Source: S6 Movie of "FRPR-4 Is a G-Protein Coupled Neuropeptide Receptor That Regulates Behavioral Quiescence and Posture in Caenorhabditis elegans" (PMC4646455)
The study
The authors test which neuropeptides activate the receptor FRPR-4 in cultured cells, and what happens to worm behaviour (movement, feeding, posture) when frpr-4 or the peptide gene flp-13 is removed or overexpressed.

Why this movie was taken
It is one of a set of crawling movies comparing genotypes. It shows one first-day adult of strain NQ756, which carries extra frpr-4 (and frpr-4:gfp) under the twk-16 promoter, used to drive expression in a single neuron, DVA. The strain also carries a myo-2>mCherry injection marker. The worm is on an unseeded agar plate (no bacteria), filmed with a monochrome camera on a stereomicroscope. The image is a single greyscale panel with the worm dark on a grey background; no fluorescence is shown. The on-screen label reads "DVA:frpr-4 Over-Expression". Playback is stated as 8 times real speed; no clock or scale bar is visible in the frames supplied. Wild-type worms are in a separate movie.

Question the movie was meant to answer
How does a worm overexpressing frpr-4 in DVA move, and what is the shape of its body bends as it crawls?

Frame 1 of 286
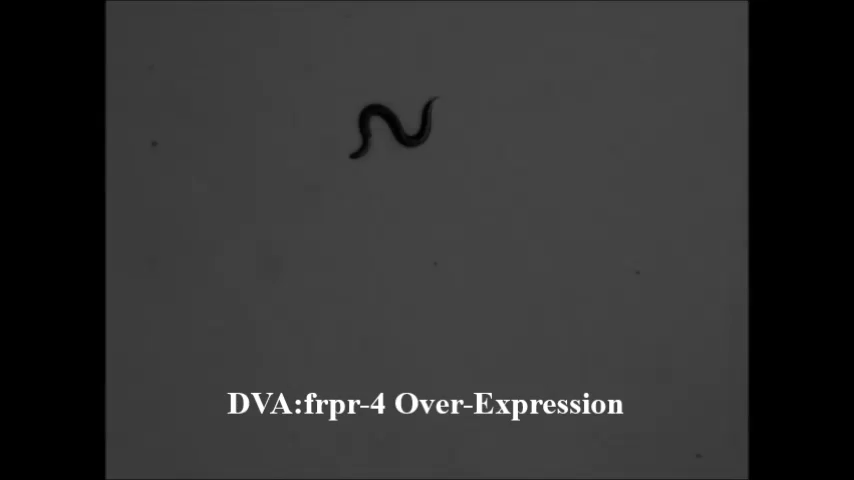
This adult worm crawls by passing dorsoventral bends along its body: cholinergic motor neurons contract muscle on one side while GABAergic neurons relax the opposite side, and stretch feedback helps set how far each bend goes. DVA, a single interneuron with its cell body in the tail and a process running along the ventral cord to the nerve ring, supplies part of that feedback. In other work, body bending activates DVA through the TRP-4 channel, and its peptide NLP-12 raises acetylcholine release at neuromuscular junctions. FRPR-4 is a G-protein-coupled receptor for neuropeptides, so extra receptor in DVA should make this neuron more responsive to circulating peptide; whether that excites or quiets it is what the worm's posture may reveal.

At the start the worm holds two deep, opposite bends, with its middle segment running steeply between them, so muscle on alternating sides is strongly shortened. The finely tapered end is probably the tail and the blunter end the head. These bends look deeper than the shallow sinusoid typical of wild-type crawling, but one frame cannot separate a lasting change in bend depth from a momentary posture, such as a turn, or show whether the worm is moving. Without food, wild-type worms usually roam, reverse and turn.

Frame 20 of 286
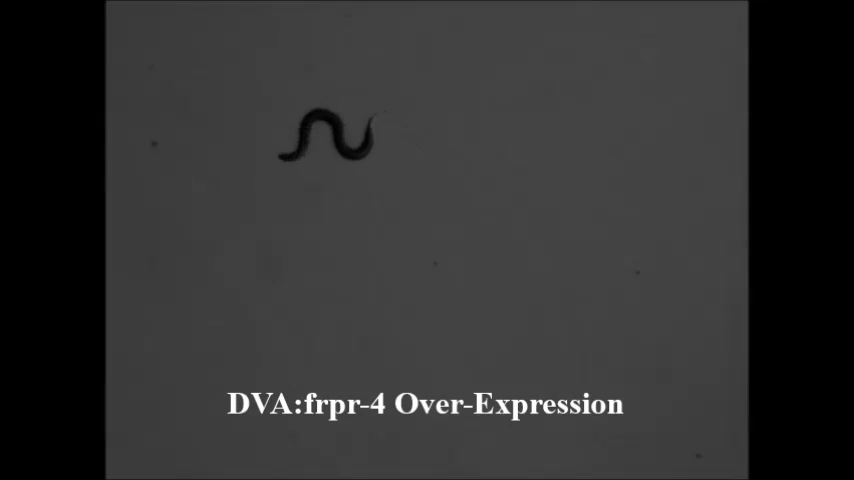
The worm is crawling forward: each bend starts at the head and passes back to the tail, as expected when B-type cholinergic motor neurons relay curvature backward, each segment sensing the bend ahead of it. A new bend forms behind the head, deepens, and stays almost fixed on the agar while the body threads through it until it reaches the tail. The muscle waves therefore grip with little slip. The blunt end leads and starts each bend, supporting its identification as the head.

After slightly more than one cycle, the worm has advanced by most of its end-to-end span without a visible reversal. Successive bends on both sides remain deep, with steep segments between them, so the opening posture was not a momentary turn. Alternation and wave coordination are intact; bend depth is what looks exaggerated. Extra FRPR-4 may be increasing DVA output, perhaps NLP-12 release, thereby strengthening contraction, but the movie measures neither, and wild type is needed for comparison.

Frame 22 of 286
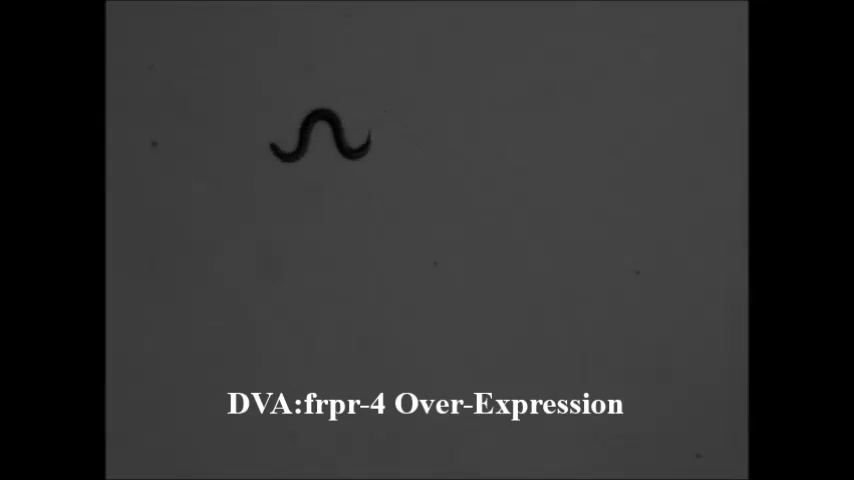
The worm is starting the next forward wave: muscle on one side of the neck is shortening, so the head, which had pointed almost straight ahead, swings round and a new bend forms just behind it. In other work, head motor neurons such as SMD and RMD drive such swings, and B-type neurons then carry the curvature backward.

The midbody bend holds its place on the agar while the body threads through it, and the tail tip draws down into the rear bend. The new neck bend curves toward the same side as this rear bend, with the opposite midbody bend between them, so the body spans roughly one full wave from neck to tail and alternation remains orderly.

The neck bend deepens over this interval, showing that bending builds up from the front. Extra FRPR-4 in DVA probably alters how strongly such a bend develops rather than its rhythm or direction, but this short step cannot test that.

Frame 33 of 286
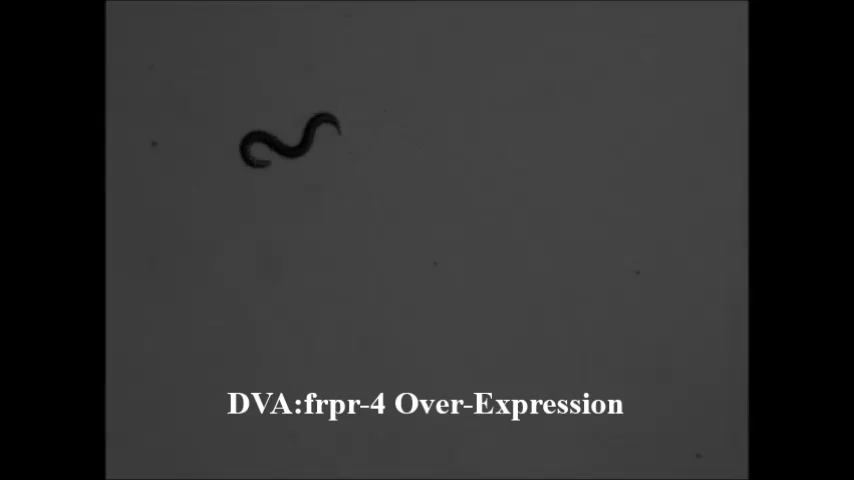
The worm is folding its head into a bend much deeper than those before it, while the rest of the body keeps crawling forward. The head first swings out of the earlier neck bend, then muscle on the opposite side shortens. Curvature builds until the head points sideways and, late in the interval, hooks back toward the tail, so the front of the body, nose included, turns through about 220°, against roughly 150-170° in the bends before.

The former neck bend now lies at midbody and the former midbody bend near the tail. Both stay nearly fixed on the agar, though the midbody one opens to about 100°, and the tail has left the old rear bend, so wave relay remains intact. No reversal comes first.

This is either a steep turn, resembling the start of an omega turn, or an exaggerated crawling bend. In other work, SMD and RIV neurons help drive deep turns. Extra FRPR-4 in DVA may make bending overshoot, perhaps through NLP-12 acting on head motor circuits; in other work NLP-12 acts on SMD head motor neurons through its receptor CKR-1 (PMC8626090). Spontaneous turning would look similar. Whether the body follows the hook or the head swings back should help distinguish them.

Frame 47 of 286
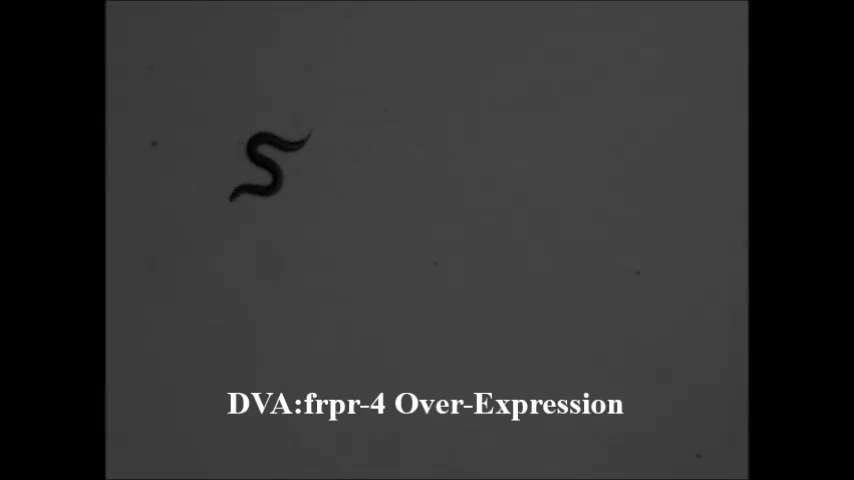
The worm resolves the hooked head bend by bending the other way, so this was a deep crawling bend rather than a closed omega turn. The head first slides a little farther toward the tail, then swings outward and curls to the opposite side. Muscle shortening has therefore switched sides in the neck, and the new bend deepens as the body feeds into it. By the end, the nose is beginning to curve back toward the first side.

The hook bend stays nearly fixed on the agar and now lies just behind midbody, while the tail draws through the older rear bend. Orderly relay with little slip continues, but the strong bend has redirected the wave, steering the worm toward the hook's side.

Bends on both sides are deep, so the worm is not simply curling one way. They are not equal, though: the hook held nearly 200° in the neck, while the opposite bend reached about 155°. Overactive DVA feedback could delay the end of each bend on both sides, with a steering bias added on the hook's side.

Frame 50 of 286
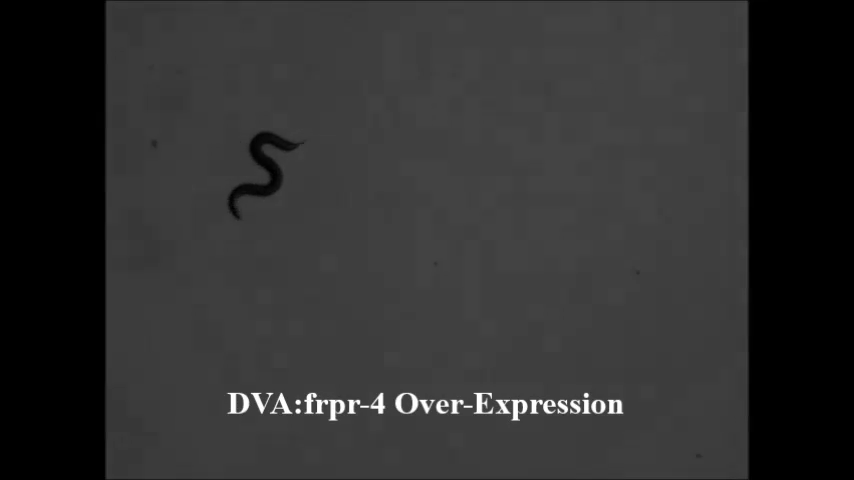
The worm is starting the next half-cycle of its forward wave: neck muscle on the same side as the earlier hook shortens, so the slight nose curl grows into a proper bend. The nose swings from pointing outward to pointing partly back across the worm's path, already more than a quarter-turn, while the two deep bends behind it hold their places on the agar. The tail tip draws forward and loses most of its old curl, so the wave is still relayed backward with little slip.

Three alternating bends now share the body, which fits repeated overshoot on both sides better than one steering event. The direction of DVA's change stays open: in other work, losing TRP-4, the channel DVA uses to sense stretch, also exaggerates bending (PMC4281349), so FRPR-4 might boost DVA's excitatory output or disrupt its limiting feedback.

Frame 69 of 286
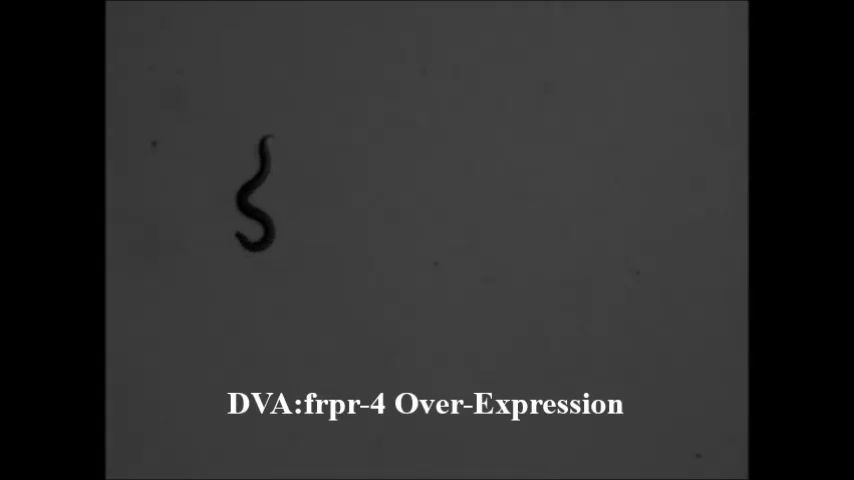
The worm completes one deep neck bend and swings into the next, opposite one, still crawling forward but more slowly. The nose first continues round until it points across the body's path. Muscle on the opposite side of the neck then shortens: the head tip turns first, the neck follows, and by the end the nose hooks partly back toward the midbody. Head motor neurons have therefore switched sides with no reversal or closed turn. During the second half of the interval the body threads forward at less than half its earlier pace and the tail tip barely moves, so this half-cycle lasts longer than the ones before it.

The earlier neck bend now sits near midbody, but has opened from nearly a hairpin (about 170°) to about 100°, and the posterior body is almost straight. Bending is therefore strongest in front and fades backward, and the opening bends cut inward, so grip is imperfect.

Deep bends keep alternating while the course swings gradually toward the side of the first hook, which fits exaggerated crawling with a steering bias better than one-off turns. DVA's process runs to the nerve ring, so altered DVA signalling could act on head bending, though deeper bends in front than behind also occur in normal crawling.

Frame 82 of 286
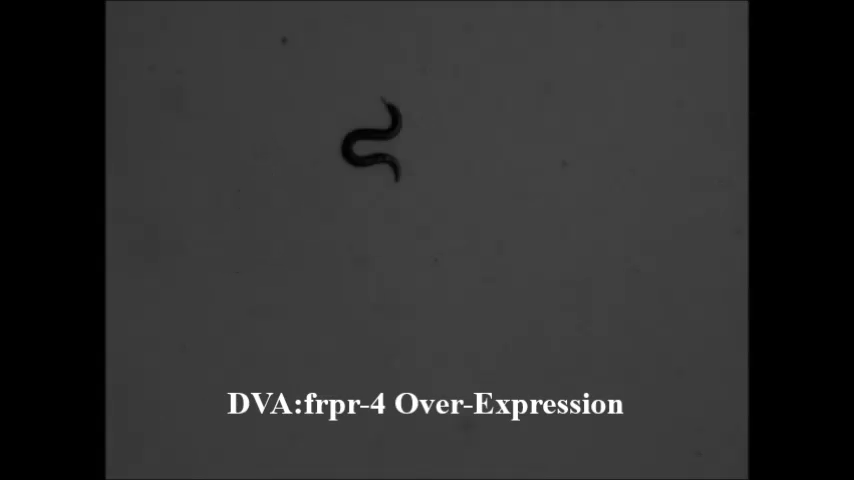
The worm keeps crawling forward and completes another full switch of neck bending. Neck muscle on the hooked side lengthens, the head swings outward, and muscle on the opposite side shortens until the nose has turned through about half a circle. By the end, that hairpin bend has reached midbody, the previous bend lies near the tail, and the head is already curving the other way.

The plate was shifted while the worm was briefly lost from view, but measured against marks on the agar, both deep bends barely moved while the body threaded through them. Grip is therefore good for this cycle, and the rear bend is also deep, which weakens my suggestion at frame 69 that bending fades backward.

Curvature stays exaggerated as it is relayed, so the change probably affects bend depth along the body, not only head steering. That would fit DVA's ventral cord process, but inherited head curvature could produce the same pattern.

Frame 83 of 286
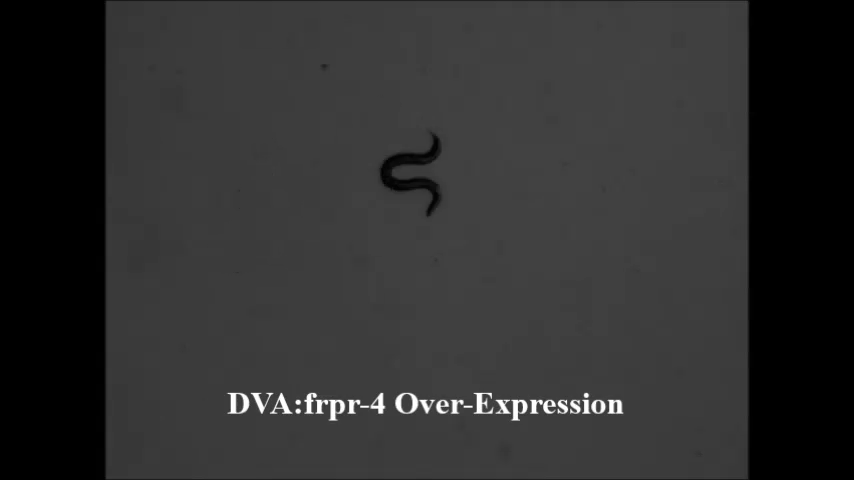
The worm is carrying on its forward wave: muscle on one side of the neck keeps shortening, so the slight head curl builds into a distinct new bend. The nose, which had pointed roughly straight out from that curl, now angles back toward the hairpin side. The tail tip meanwhile slides forward through the rear bend, so the whole body is advancing along its own track.

Most of the apparent jump is the plate being moved. Relative to a mark on the agar, the midbody hairpin barely shifts and keeps its nearly half-circle shape, which again indicates good grip and backward relay by B-type motor neurons.

The new neck bend curves the same way as the tail bend, with the hairpin opposing both, so side-to-side alternation is preserved. This supports the view that extra FRPR-4 in DVA probably affects bend depth rather than wave order, but so short a step cannot show how deep this bend will become.

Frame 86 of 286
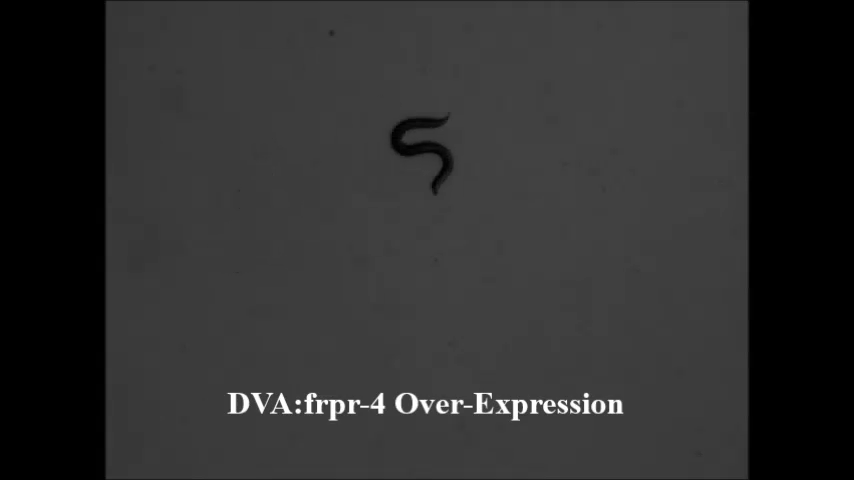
The worm feeds more of its front half into the new neck bend while the tail is drawn out of the rear bend. The neck bend grows mainly longer and broader: its outer edge shifts slightly outward, but the head's direction changes little. Shortened muscle therefore now occupies a longer stretch behind the head, as expected if B-type motor neurons relay the curvature backward.

Measured against the moving agar mark, the hairpin stays almost in place and slips back to just behind midbody, and the tail tip reaches the rear bend's old apex, nearly uncurling as it follows the body's track.

At the end the nose tip turns slightly outward, probably the first sign that head motor neurons are switching sides. If so, this bend is being ended at well over a quarter-turn but short of the hairpin's half-circle, so bend depth varies between cycles. Altered DVA feedback would then bias bends toward being deep without fixing their size, though this flick could also be a brief head movement.

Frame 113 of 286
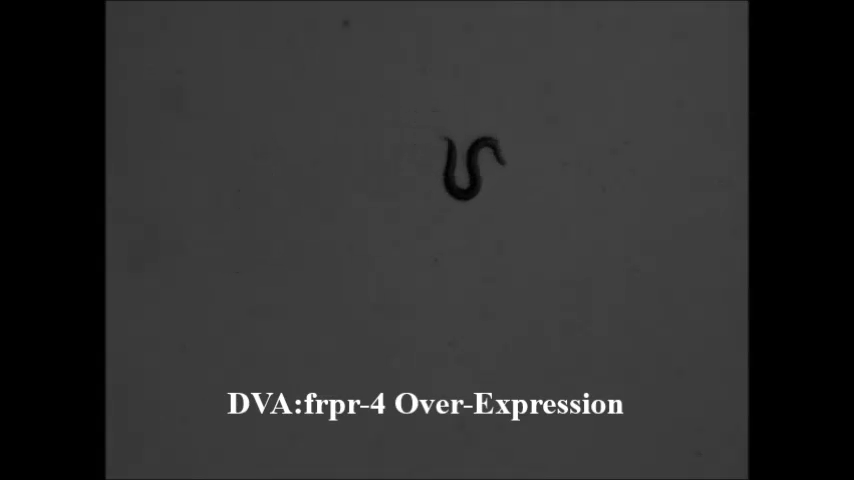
The worm completes one full neck hairpin and begins its opposite, still crawling forward. The outward nose flick at frame 86 was indeed the start of a side switch: the head swings out, then neck muscle shortens until the nose has turned through slightly more than half a circle, about 210°, and lies close beside its own body. The head does not close into an omega turn; it swings outward and folds the other way.

The new hairpin holds its place on the agar and reaches just behind midbody, while the tail slides out of the old hairpin and through the bend between them. That intervening bend settled at only about a quarter-turn, much shallower than its neighbours, so the worm veers toward the hairpins' side. The hook at frame 33 lay on this same side, and since then the heading has swung that way by more than a quarter-turn. The next bend, on the opposite side, is nonetheless deep, at about 160°, so both sides overshoot while a steady bias makes one side deeper.

Deep bends therefore recur without blocking the next switch. Altered DVA signalling probably lets curvature overshoot before feedback ends it, while the rhythm generator keeps working.

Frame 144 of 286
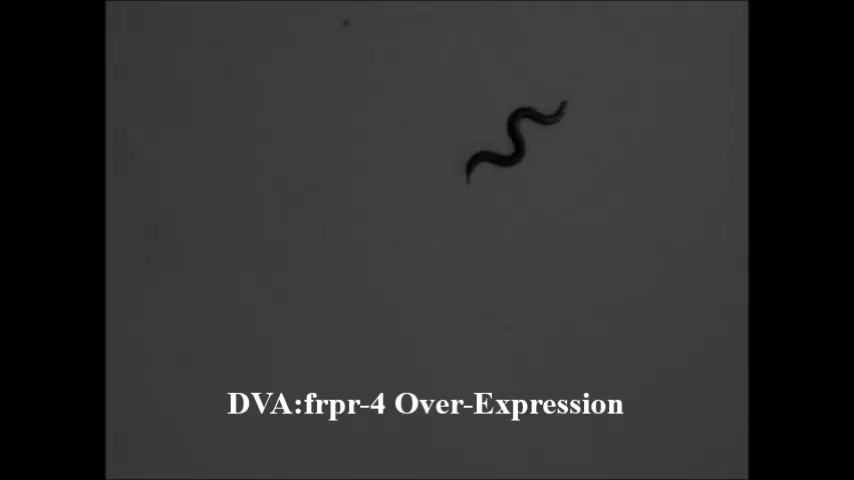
The worm keeps crawling forward with less extreme bends, and its undulation becomes more regular. The head ends the neck bend seen at frame 113 by swinging out, then curls to the opposite side, back again, and starts a third swing, so neck muscle switches sides repeatedly, with no reversal. In the first of these swings the nose briefly turns through half a circle, but the bend settles at about 165° once the nose opens. The tail leaves the old hairpin and follows the body into the next bend, showing that curvature is still relayed backward.

The next full bend, on the other side, reaches about 145°, so the two alternate with more similar depth than before and the worm holds a steadier course. As the body threads through them, the older bends stay nearly in place but open toward a quarter-turn, cutting slightly inward. This revives the frame 69 suggestion that curvature fades backward.

Hairpins are therefore intermittent, not locked in. Altered DVA signalling probably raises the chance or size of overshoot while motor circuits can still end bends earlier, though occasional steering could explain part of the variation.

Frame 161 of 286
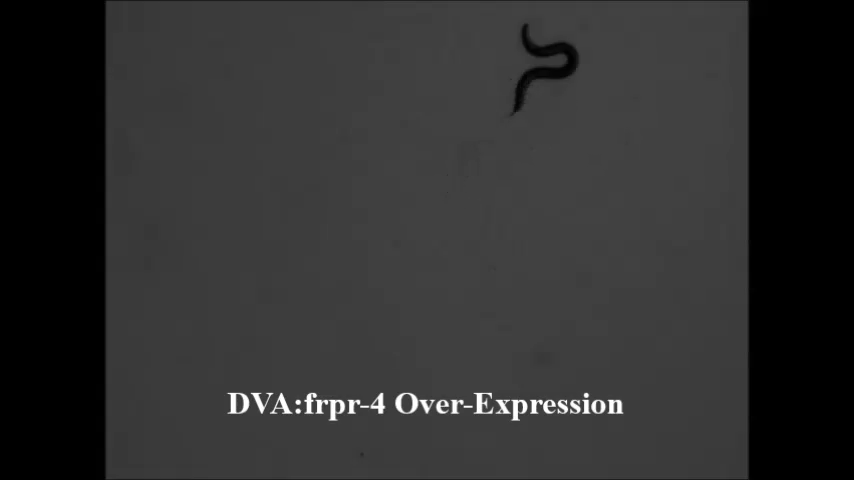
The worm produces another hairpin after its calmer stretch. Muscle on one side of the neck keeps shortening until the nose has swung through slightly more than half a circle and points back toward the midbody. This is again the side of the earlier hairpins. Opposing muscle then takes over: first only the nose flicks outward, then the neck follows, and the head ends about a quarter-turn into the next bend. With no reversal and no closed omega turn, this is again an overshooting crawl bend that the head circuit ends by itself, though it also steers the worm.

The hairpin stays fixed on the agar and reaches about midbody, while the two older bends cut inward and open as the tail slides through. Grip and curvature are thus best kept in the new bend and weaker behind, as at frame 144.

The shallower cycles were therefore a pause, not recovery. Altered DVA feedback probably lets some bends run on before the switch; because the deepest ones keep falling on one side, a steering bias probably adds to it.

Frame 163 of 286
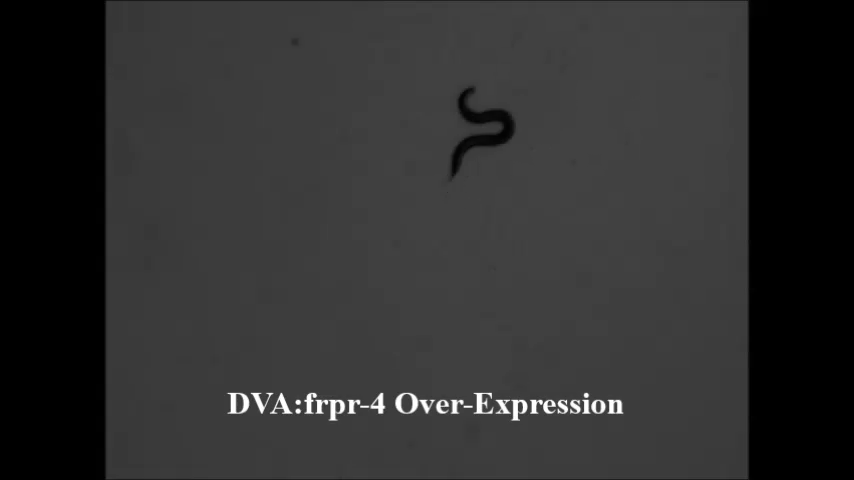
The worm is deepening the new neck bend that follows the hairpin. Muscle on the side opposite the hairpin keeps shortening from the nose tip back into the neck, so the nose first angles inward and then curls over until the bend is well beyond a quarter-turn, approaching a half-circle. The tail slides only slightly forward, so over this short step the head curls faster than the body advances.

Most of the worm's apparent displacement is the plate being moved: a faint agar mark shifts by nearly the same amount, so the hairpin stays roughly in place and keeps its shape just behind its own switch point at midbody.

A deep bend thus follows directly on the opposite side, as at frame 47, which favours overshoot on both sides over a single steering turn. Extra FRPR-4 in DVA probably weakens or delays the feedback that ends a bend, although the final depth of this one is not yet visible.

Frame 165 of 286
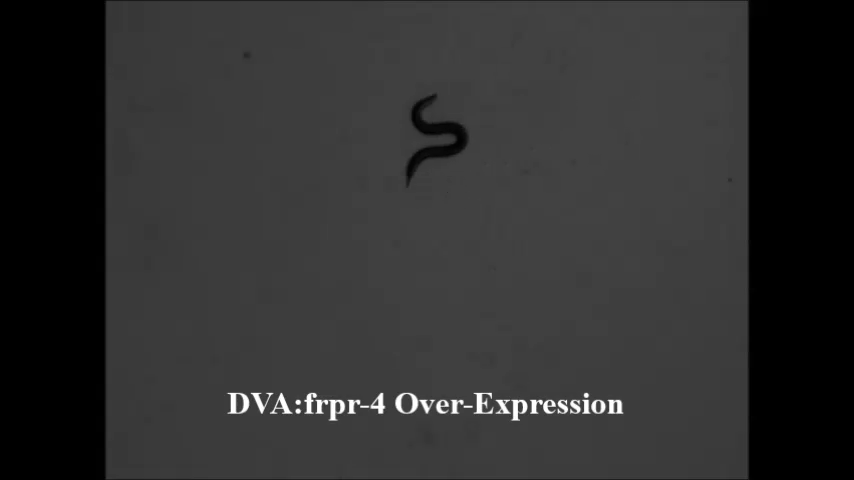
The worm pauses the deepening of its new neck bend: the tightly curled nose tip opens outward while the curved neck behind it holds. The nose had pointed across the worm's path and now angles away from the hairpin, mostly in the first half of this short interval. Muscle that was shortened at the very front has therefore relaxed, either because head motor neurons are starting to switch sides or as a brief head movement riding on the neck bend; this step alone cannot separate the two.

Measured against the agar mark, the midbody hairpin stays put and keeps its shape, while the head extends and the tail tip slides slightly forward, so forward crawling continues with good grip.

The neck bend, at roughly 145°, is still well beyond a quarter-turn, and part of the near half-circle I described at frame 163 was a transient nose curl. Whether this bend stops here or deepens further would show how far the head can limit overshoot, whatever extra FRPR-4 does to DVA signalling.

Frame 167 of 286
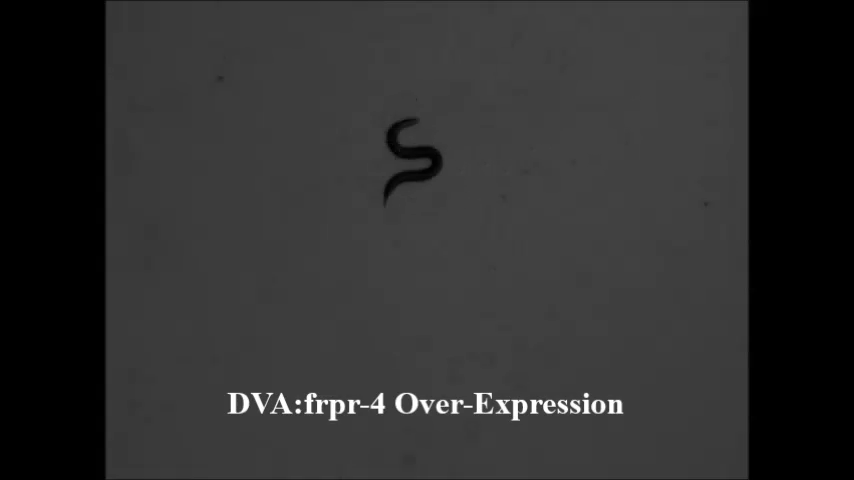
The worm resumes deepening its neck bend: muscle on the shortened side contracts again at the front, so the nose, which had opened outward, swings back across the worm's path. Most of this turn comes in the first half of the interval. The head then extends a little farther and ends almost parallel to the body segment leading into the hairpin, making the neck bend nearly a half-circle. The outward movement at frame 165 was therefore a brief head movement, not the start of a side switch.

Relative to the agar marks, the hairpin and the outer edge of the neck bend stay put while the tail tip slides forward, so the body keeps threading through both bends. Small nose movements, in other work driven by head motor neurons such as RMD, can probably ride on a slower neck bend without ending it. Two near half-circles on opposite sides again favour two-sided overshoot, consistent with altered DVA feedback.

